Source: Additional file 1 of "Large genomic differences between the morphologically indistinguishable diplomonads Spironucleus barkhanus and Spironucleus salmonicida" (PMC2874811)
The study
The authors compare Spironucleus barkhanus, a commensal of wild freshwater fish, with Spironucleus salmonicida, a parasite of salmonid fish. Diplomonads are flagellated single-celled organisms of oxygen-poor environments, typically with two nuclei and a double set of flagella. The work is mostly on expressed genes, sequence variation and genome size; movies of living cells accompany it.

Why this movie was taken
It records the appearance of S. barkhanus; a companion movie, also with a 40× lens, shows S. salmonicida. The cells come from an isolate from the gall bladder of a grayling (Norway), grown without other organisms at 4°C in TYI-S-33 medium with bile. No genetic change, drug treatment or fluorescent marker is mentioned; the image is a single greyscale light-microscopy view with a 40× lens. There are 67 frames; the frame interval, total duration, recording temperature and scale are not given, and the first and last frames carry no clock or scale bar.

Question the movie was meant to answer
What do living S. barkhanus cells look like, in cell shape and flagella, and how do they behave over the recording?

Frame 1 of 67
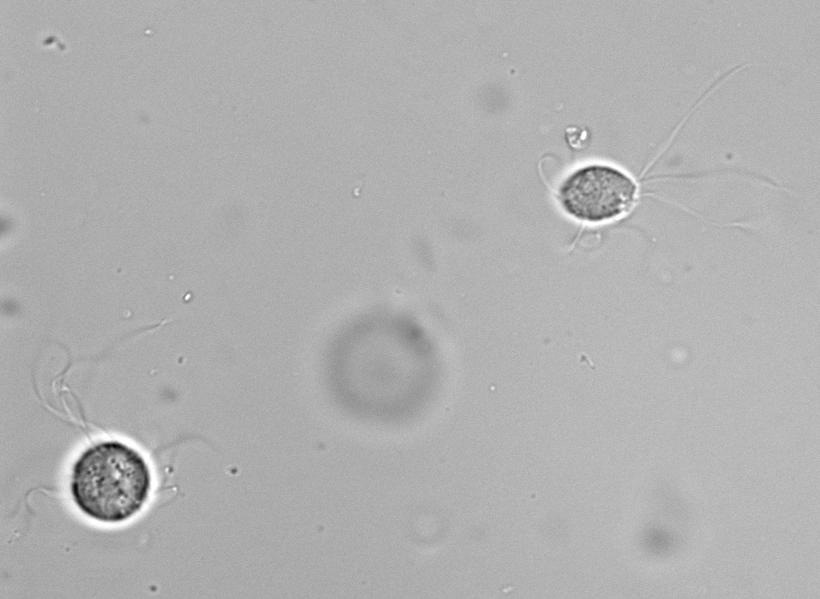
These are living *Spironucleus barkhanus* cells, free-swimming diplomonads that normally drive themselves with eight flagella. In the genus generally, two nuclei lie near the front, each with basal bodies for three forward flagella and one recurrent flagellum, which runs back through the cell and trails from the rear. Dynein motors sliding microtubules within each axoneme bend the flagella. Energy comes from fermentation, since these cells lack respiring mitochondria. With no treatment or marker, the movie asks simply how the cells are shaped and how their flagella move.

Two cells are in focus and differ in form. One is ovoid, with at least three long rays fanning from its narrower pole and shorter curved filaments at the blunt end and on one flank. The narrow pole is probably the rear, with the recurrent flagella among its long rays: in the companion movie of the related *S. salmonicida*, pear-shaped cells swim blunt end first and trail long flagella from the tapered end. The other cell is round, with bright inclusions, a long tangled bundle on one side and shorter flagella on both flanks, so its front-to-back axis is hard to assign. It may be a swimmer seen end-on, or a cell that has rounded up through stress or before division. Neither nuclei nor a full flagellar count can be resolved in the granular cytoplasm and halo, and one frame cannot show whether the flagella are beating. A large blurred disc between them is probably another rounded cell at a different depth.

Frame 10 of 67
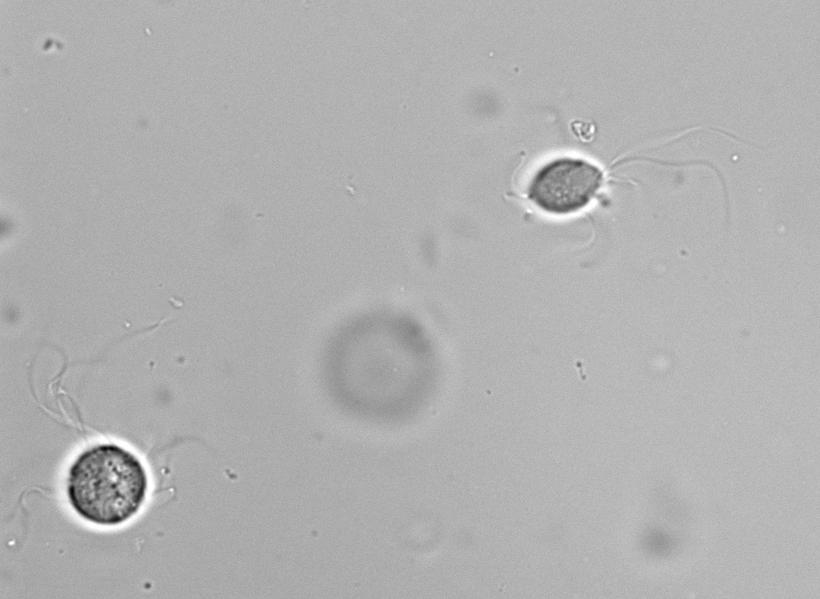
The ovoid cell is beating its flagella but making little headway: it rocks back and forth and gains only about two fifths of a body length blunt end first, with some sideways slip. Short flagella on its flank repeatedly splay, curl and sweep into new arcs, and others flick around the blunt end, while long filaments at the narrow pole carry slower-looking, broad bends. This fits the blunt end being anterior and the long filaments including the trailing recurrent flagella, although the three long filaments seen at first exceed the expected recurrent pair. Poorly coordinated strokes or contact with the glass could explain the weak propulsion. The body looks darker, and it shortens by about a tenth in one late frame before regaining its length, so the cell is tilting and changing depth rather than losing volume. A dark speck beside the narrow pole moves with the cell and is probably stuck to it.

The round cell's flagella hold almost the same tangled shape throughout, so they are not visibly beating. That favours a rounded, quiescent or stressed cell over an end-on swimmer, but does not show that it is dead.

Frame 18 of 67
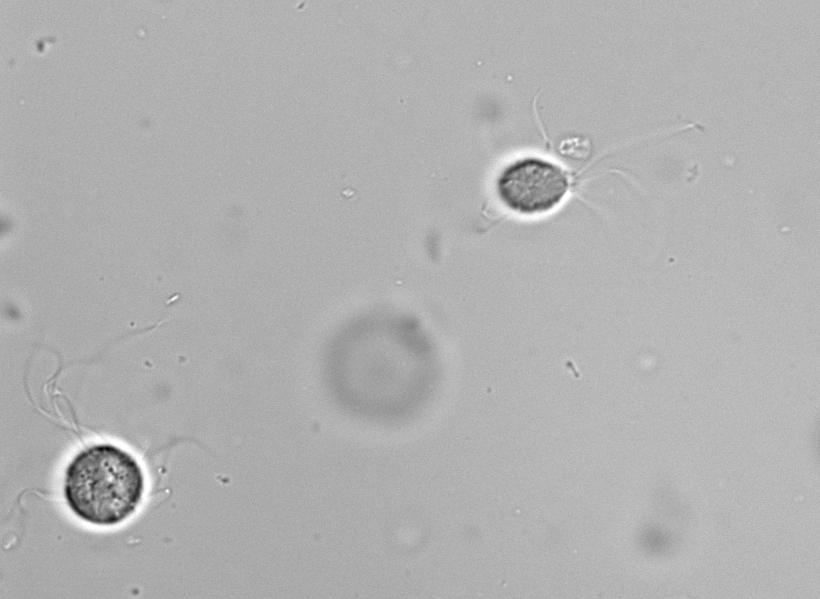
The ovoid cell keeps creeping blunt end first, covering about two fifths of a body length, but not steadily. It sways from side to side, and late in the interval it slips back by about a fifth of a body length while its outline shortens, as if it tilts, before advancing again. Its overall displacement still clearly exceeds the slight drift of the round cell. Its flank flagella repeatedly extend sideways, then bend and curl, while shorter ones loop around the leading end and the long filaments undulate behind. During the slip the anterior flagella spread widely on both flanks and around the blunt end, and about five can be separated, close to the six expected. This supports a blunt anterior end, with the long trailing filaments including the recurrent pair. More than two filaments still appear at the rear; fast beats smeared within an exposure, or extra flagella before division, could explain this.

A nearby debris clump turns and approaches the cell's flank, suggesting that the strokes stir the surrounding fluid or touch it. Poorly synchronised power strokes probably cancel part of the thrust.

The round cell's flagella remain in the same tangle, so it still shows no active beating.

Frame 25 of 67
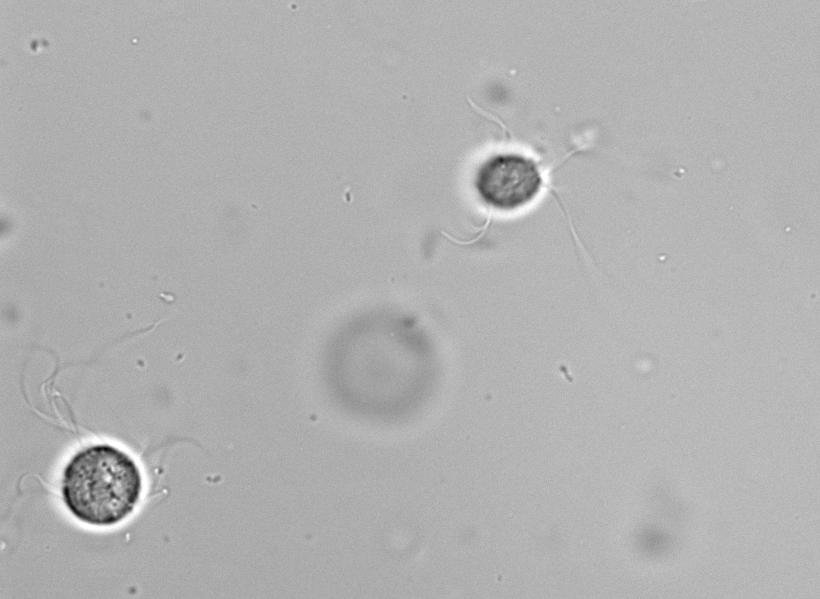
The ovoid cell is still driving itself weakly, and its flagella now separate into an arrangement closer to the diplomonad plan. It first sways sideways, then slides back while advancing blunt end first, gaining only about a quarter to a third of a body length beyond the shared drift. Early on, several flagella loop and spread ahead of the blunt end. They then sweep back into one group on each flank, which hold nearly the same curved pose in the last two frames.

That two-sided layout fits two mirrored anterior sets, probably with several flagella overlapping in each. At the narrow pole, the fan of filaments resolves into two diverging ones, as expected for the recurrent pair. This weakens the idea of extra flagella before division, though others could be out of focus. Sideways swings without matching progress suggest that the two anterior sets beat unevenly. The outline also shortens slightly, probably because the body tilts.

The round cell keeps its long tangle, but one short flank flagellum folds up into a tight arch over the last three or four frames. That is the first sign that not all of its flagella are still.

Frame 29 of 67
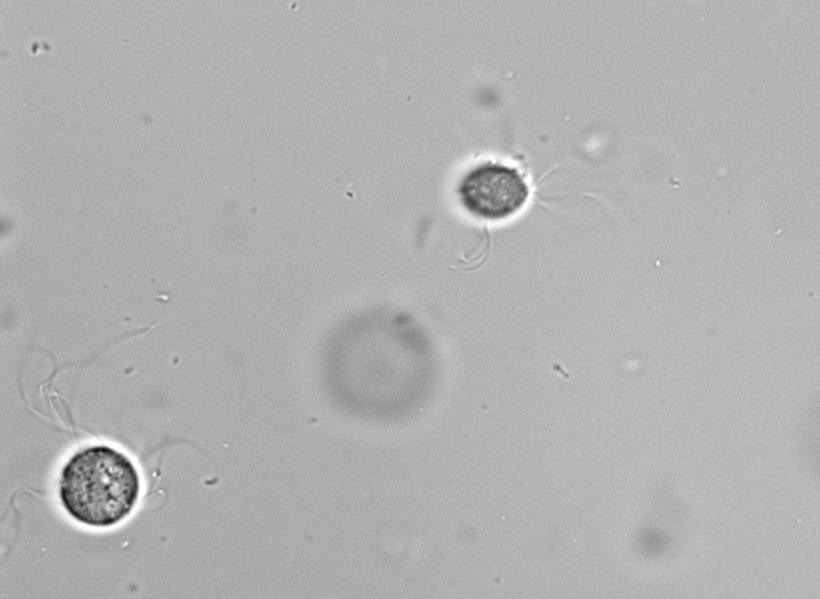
The ovoid cell is still beating both ends of its flagellar apparatus, but the motion comes as a sideways shift followed by a short step forward. It first moves toward one flank with little progress, then advances blunt end first late in the interval, for a net shift of about a quarter of a body length beyond the drift. The flank group on the side it moves toward curls and resolves into at least two nested flagella, supporting several flagella per anterior set. The opposite group stays extended longer, then fades, probably as it swings out of focus. Such unequal strokes could produce the sideways push.

The two trailing filaments swing closer together behind the cell before breaking into short visible segments, which more likely reflects bends crossing the focal plane than additional flagella.

The round cell's main tangle is unchanged, while the short flank flagellum that had arched reopens to nearly its earlier pose. A fold that reverses within a few frames beside an unmoving tangle favours slow active bending, although passive movement is not excluded.

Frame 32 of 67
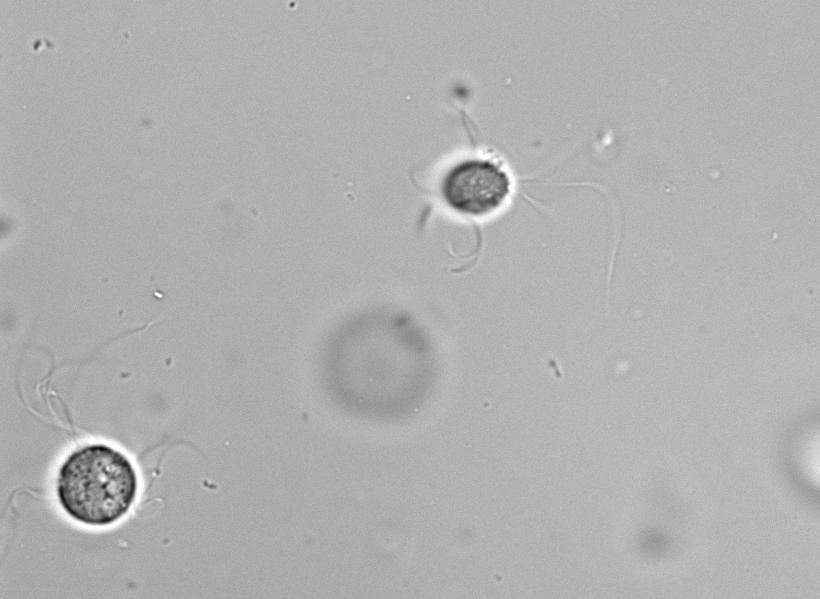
The ovoid cell keeps advancing blunt end first in steps: it moves forward, pauses, then moves again, gaining about a quarter of a body length beyond the drift. During the pause, one flank group folds forward into loops around the leading end, then opens back into its nested curl before the next frame. That resembles a recovery stroke followed by a power stroke, but the sampling is too sparse to tie each stroke to a step. The same group briefly shows three separate tips, supporting three flagella per anterior set.

At the rear, one long filament trails nearly straight, then bends sharply sideways about midway, showing active bending or a stroke reversal over a length near three body lengths. Other rays still leave the narrow pole in several directions, so settling on just two trailing flagella was premature; smeared motion could still multiply them.

The round cell keeps its tangle, and a short flagellum on one flank begins to open into a curl in the last frame. A blurred body entering at the edge is probably another cell at a different depth.

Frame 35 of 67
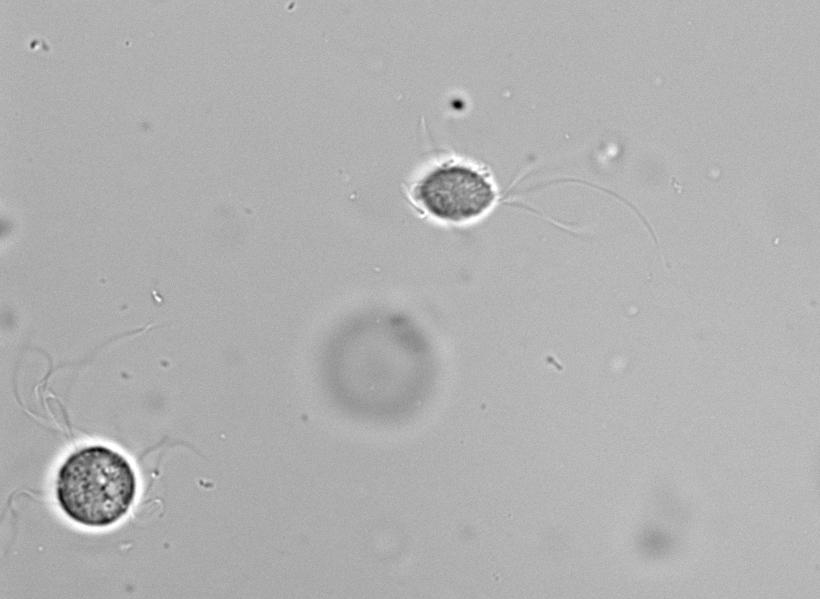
The ovoid cell makes most of its progress in one early step, nearly a quarter of a body length blunt end first, then almost stalls and slips toward one flank. The stall begins as its leading end reaches a rod-shaped particle, and by the last frame a stiff line of similar length, probably the same rod, lies against the front of the cell. Contact may therefore have helped stop it. Nearby debris shifts the same way as the sideways slip, so that part may be local flow. Flagella keep moving through the stall: one flank's nested curl fades from view, probably out of focus, while the opposite set bends, splays forward with hooked tips, then leaves one short filament visible. Poorly balanced strokes therefore remain a second explanation.

The longest trailing filament passes from an S-shaped wave to a smooth arc. At least three rays keep leaving the narrow pole in similar directions, making motion smear a weaker explanation; swept-back anterior flagella or duplicated recurrents remain possible. The body looks longer, probably as it tilts back toward the focal plane.

The blurred body at the edge departs faster than the debris drifts, so it is probably another swimmer. The round cell's tangle holds while a short flank flagellum extends into a loop.

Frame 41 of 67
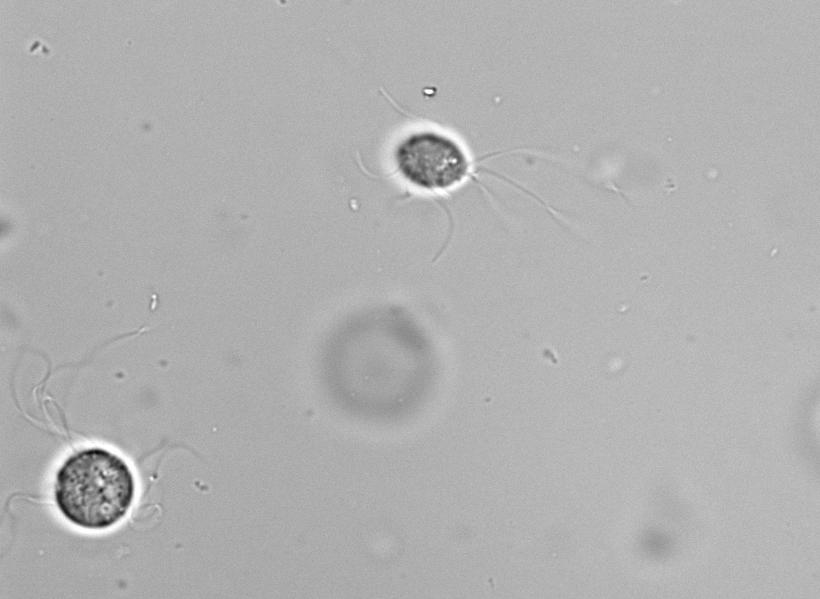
The ovoid cell is still propelling itself but steering poorly, moving sideways about as far as it advances. It gains a little over a third of a body length blunt end first, and in the last step it jumps toward one flank while its leading end turns that way. Its anterior flagella splay outward, coil into nested loops ahead of the body, then separate. One flank flagellum meanwhile keeps nearly the same backward curve for about four frames, so the two sides are probably producing unequal thrust. A nearby particle turns and travels with the cell, most likely in its flow, although flagellar contact is possible.

The body briefly looks rounder, then elongates. Bright granules come into view near one flank and move toward the midline, which fits rolling about the long axis as well as tilting. Three or more trailing filaments still diverge from the narrow pole itself. That shared origin makes swept-back anterior flagella less likely, leaving duplicated recurrents or a reversed front-to-back axis as possibilities.

The round cell's tangle is unchanged, and its looped flank flagellum stays out with only small changes of pose. A large blurred body enters at the edge, probably another cell.

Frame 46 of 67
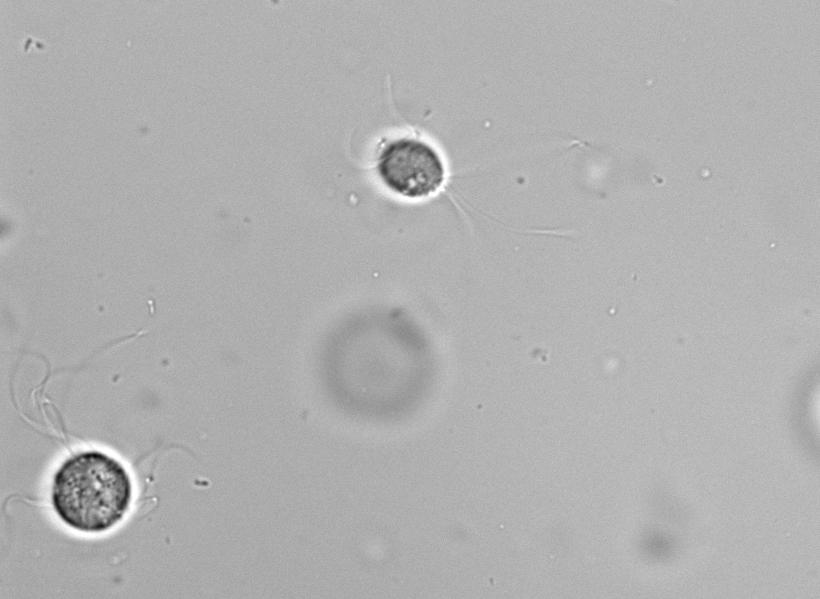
The ovoid cell creeps on weakly, blunt end first, gaining only about a fifth of a body length beyond the drift while its leading end swings slightly. It is also rolling: its bright granules keep crossing the body, from near the midline to half-way out toward one flank, while the outline becomes rounder. One flank flagellum reaches the nearby particle, which then blurs and leaves its place, so flagellar contact now looks at least as likely as flow. Ahead of the body, other anterior flagella hook, nest and uncurl. The opposite flank flagellum barely changes its curve before fading, again suggesting unequal thrust.

At the rear, two long filaments change wave shape, one finally bending sharply, while a shorter one keeps nearly the same pose. This fits two active recurrents plus a weakly moving extra filament, possibly a shorter flagellum or one partly out of focus.

The round cell's main tangle is unchanged, but its looped flank flagellum folds away early in the interval, so its short flagella can still move in both directions.

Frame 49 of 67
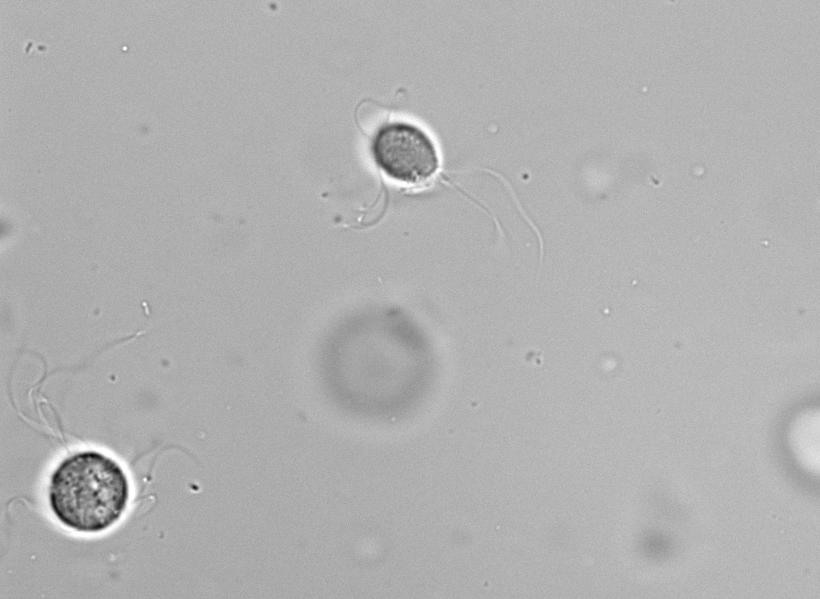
The ovoid cell turns and takes a step after briefly stalling. It slips back slightly and recovers, then in the last step moves obliquely by about a quarter of a body length, partly forward and partly sideways, while its blunt leading end swings some twenty degrees toward one flank. As it does so, flagella on the opposite flank, seen just before as scattered segments with hooked tips, form a backward-curving bundle of at least two, and the other flank's group folds into a loop by the leading end. A backward stroke on one side during recovery on the other would act like a single oar, turning the cell away from the stroking side. This supports unequal thrust, though the stroke itself falls between frames.

At the narrow pole, the ray spread toward the other side fades, leaving two long filaments bent in similar waves. That again favours two recurrents, but one looks doubled near its tip, so an extra flagellum remains possible. Fading of the bright granules fits continued rolling.

The round cell shows no clear flagellar change here.

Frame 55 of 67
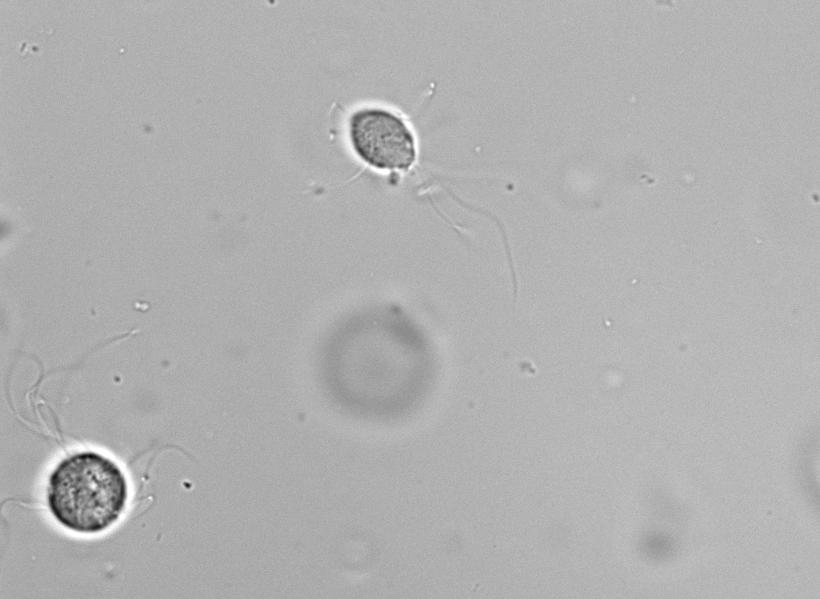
The ovoid cell first swings back out of its turn, then swims forward blunt end first, ending just over a third of a body length ahead after allowing for drift. The early slip is mainly sideways, about a fifth of a body length toward one flank, with almost no backward loss, and the leading end swings back the same way. Flagella on that flank meanwhile crowd into nested curls beside and ahead of the leading end, showing at least three tips, while the opposite loop disappears from view. A forward recovery sweep on one side without a matching stroke on the other would pull the front round in this way. Forward motion resumes in uneven steps as the flagella separate and spread, consistent with restored two-sided thrust. The body looks rounder and darker during the slip, then longer, probably from tilting.

Two long trailing filaments are clearest mid-slip, supporting a recurrent pair, but a third ray reappears later, so the count stays unsettled.

Bright material outside the body at the narrow pole is left behind as the cell advances, so some of the earlier granules may have been surface debris carried round as the cell rolled. A dark speck, in contrast, travels with the rear flank and may be stuck there.

The round cell's tangle is unchanged; only a short flank flagellum straightens slightly.

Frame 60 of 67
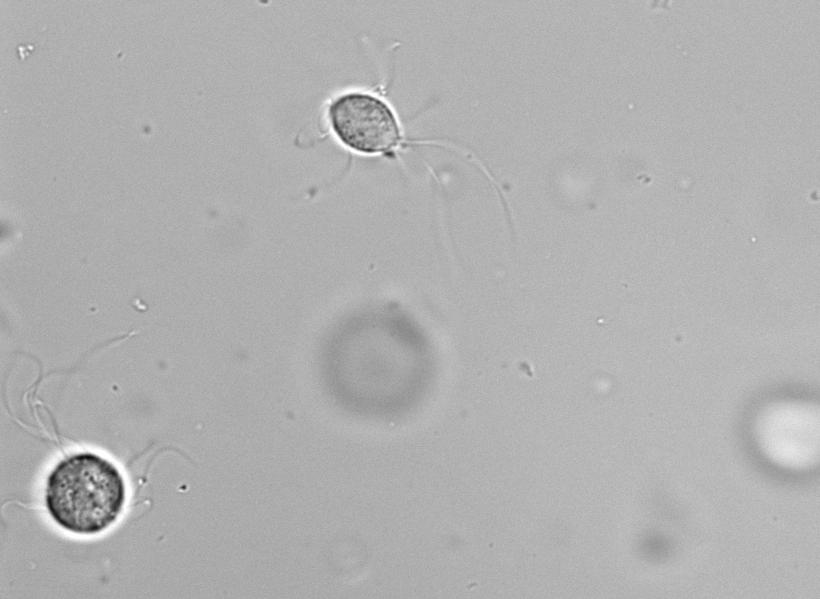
The ovoid cell now makes more consistent progress, gaining about a third of a body length blunt end first without losing ground. It almost stalls at first and takes its largest forward step next, then advances in smaller steps, one of them mostly sideways. One flank flagellum curls from a hook into a ring, while the opposite group sweeps out and extends. Both groups then fold close to the body, but this coincides with the sideways step, so it does not show that the two sets stroke together. The stroke itself falls between frames.

At the narrow pole, two long filaments separate clearly and change curvature more gradually, strengthening the recurrent-pair reading. A faint extra ray and apparent doubling of one filament still prevent a firm count. Bright material beside them stays behind and drifts away, confirming that it is outside the cell, while the dark speck travels with the rear flank, supporting attachment.

The round cell's tangle is unchanged. A blurred round body enters faster than the debris drifts, probably another cell moving at a different depth.

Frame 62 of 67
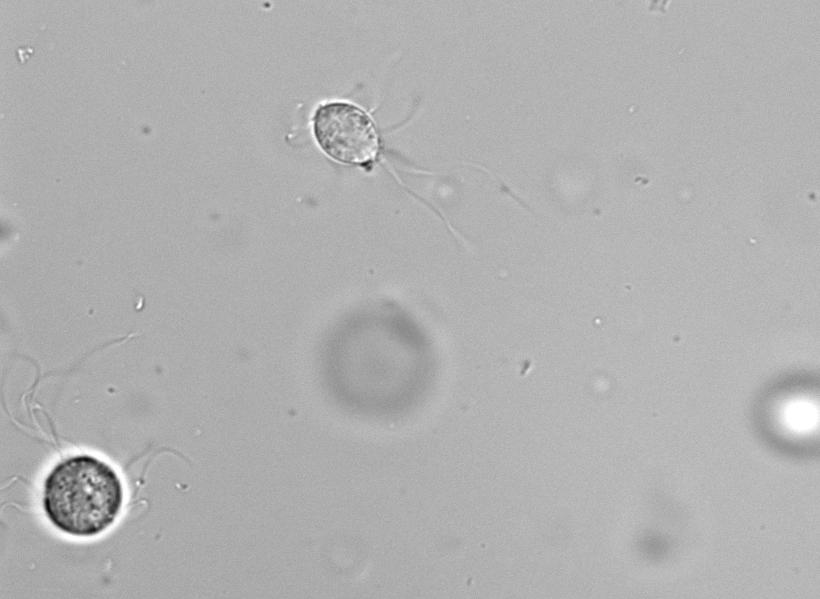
The ovoid cell is turning more than advancing. It gains only about a tenth of a body length blunt end first, but shifts about twice as far toward one flank while its leading end swings the other way. The flagellum on the flank it moves toward first sweeps outward into a long arc, then disappears against the body or out of focus, leaving a nearby particle behind. The opposite group stays spread, and one leading flagellum opens into a wide arc before folding close. Uneven strokes would explain this turn. Returning bright granules fit a tilt or roll.

At the narrow pole, two filaments pass from broad curves to straighter lines, supporting active recurrents. The dark speck moves with that end, further supporting attachment.

The round cell's tangle is fixed, although a second short flank filament becomes visible. The blurred body halts and changes focus, probably a cell changing depth or tilting.

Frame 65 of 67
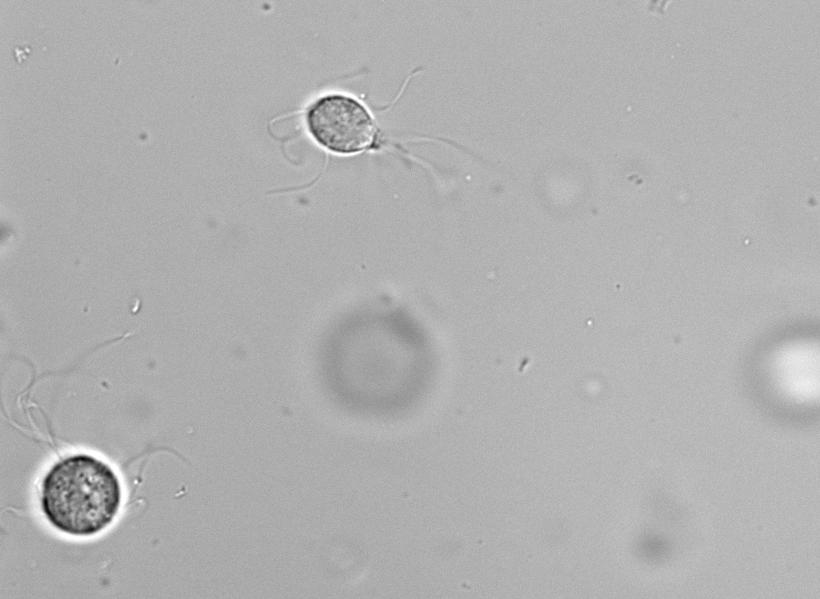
The ovoid cell is still on weak thrust, gaining little more than a tenth of a body length blunt end first. Its leading end first holds the direction reached in the last turn, then swings back by roughly ten degrees in the final step. On the flank it swings away from, one flagellum unfolds and extends, then holds nearly the same bent pose in the last two frames. Two opposite it also change little at the end, while those ahead open into two loops. Unequal or briefly stalled strokes would explain the poor headway and the reversing swings. About five anterior filaments are now separable, supporting the expected six with one hidden, although some could be parts of the same flagellum.

The two trailing filaments pass from waves to straighter lines, then shorter-looking arcs, probably bending out of focus. The dark speck moves round to the narrow pole, consistent with rolling.

The round cell's short flagella on one flank change pose in successive frames beside its fixed tangle, so weak residual beating is plausible. The blurred body travels along the edge, then back inward, faster than the drift, supporting an active swimmer.

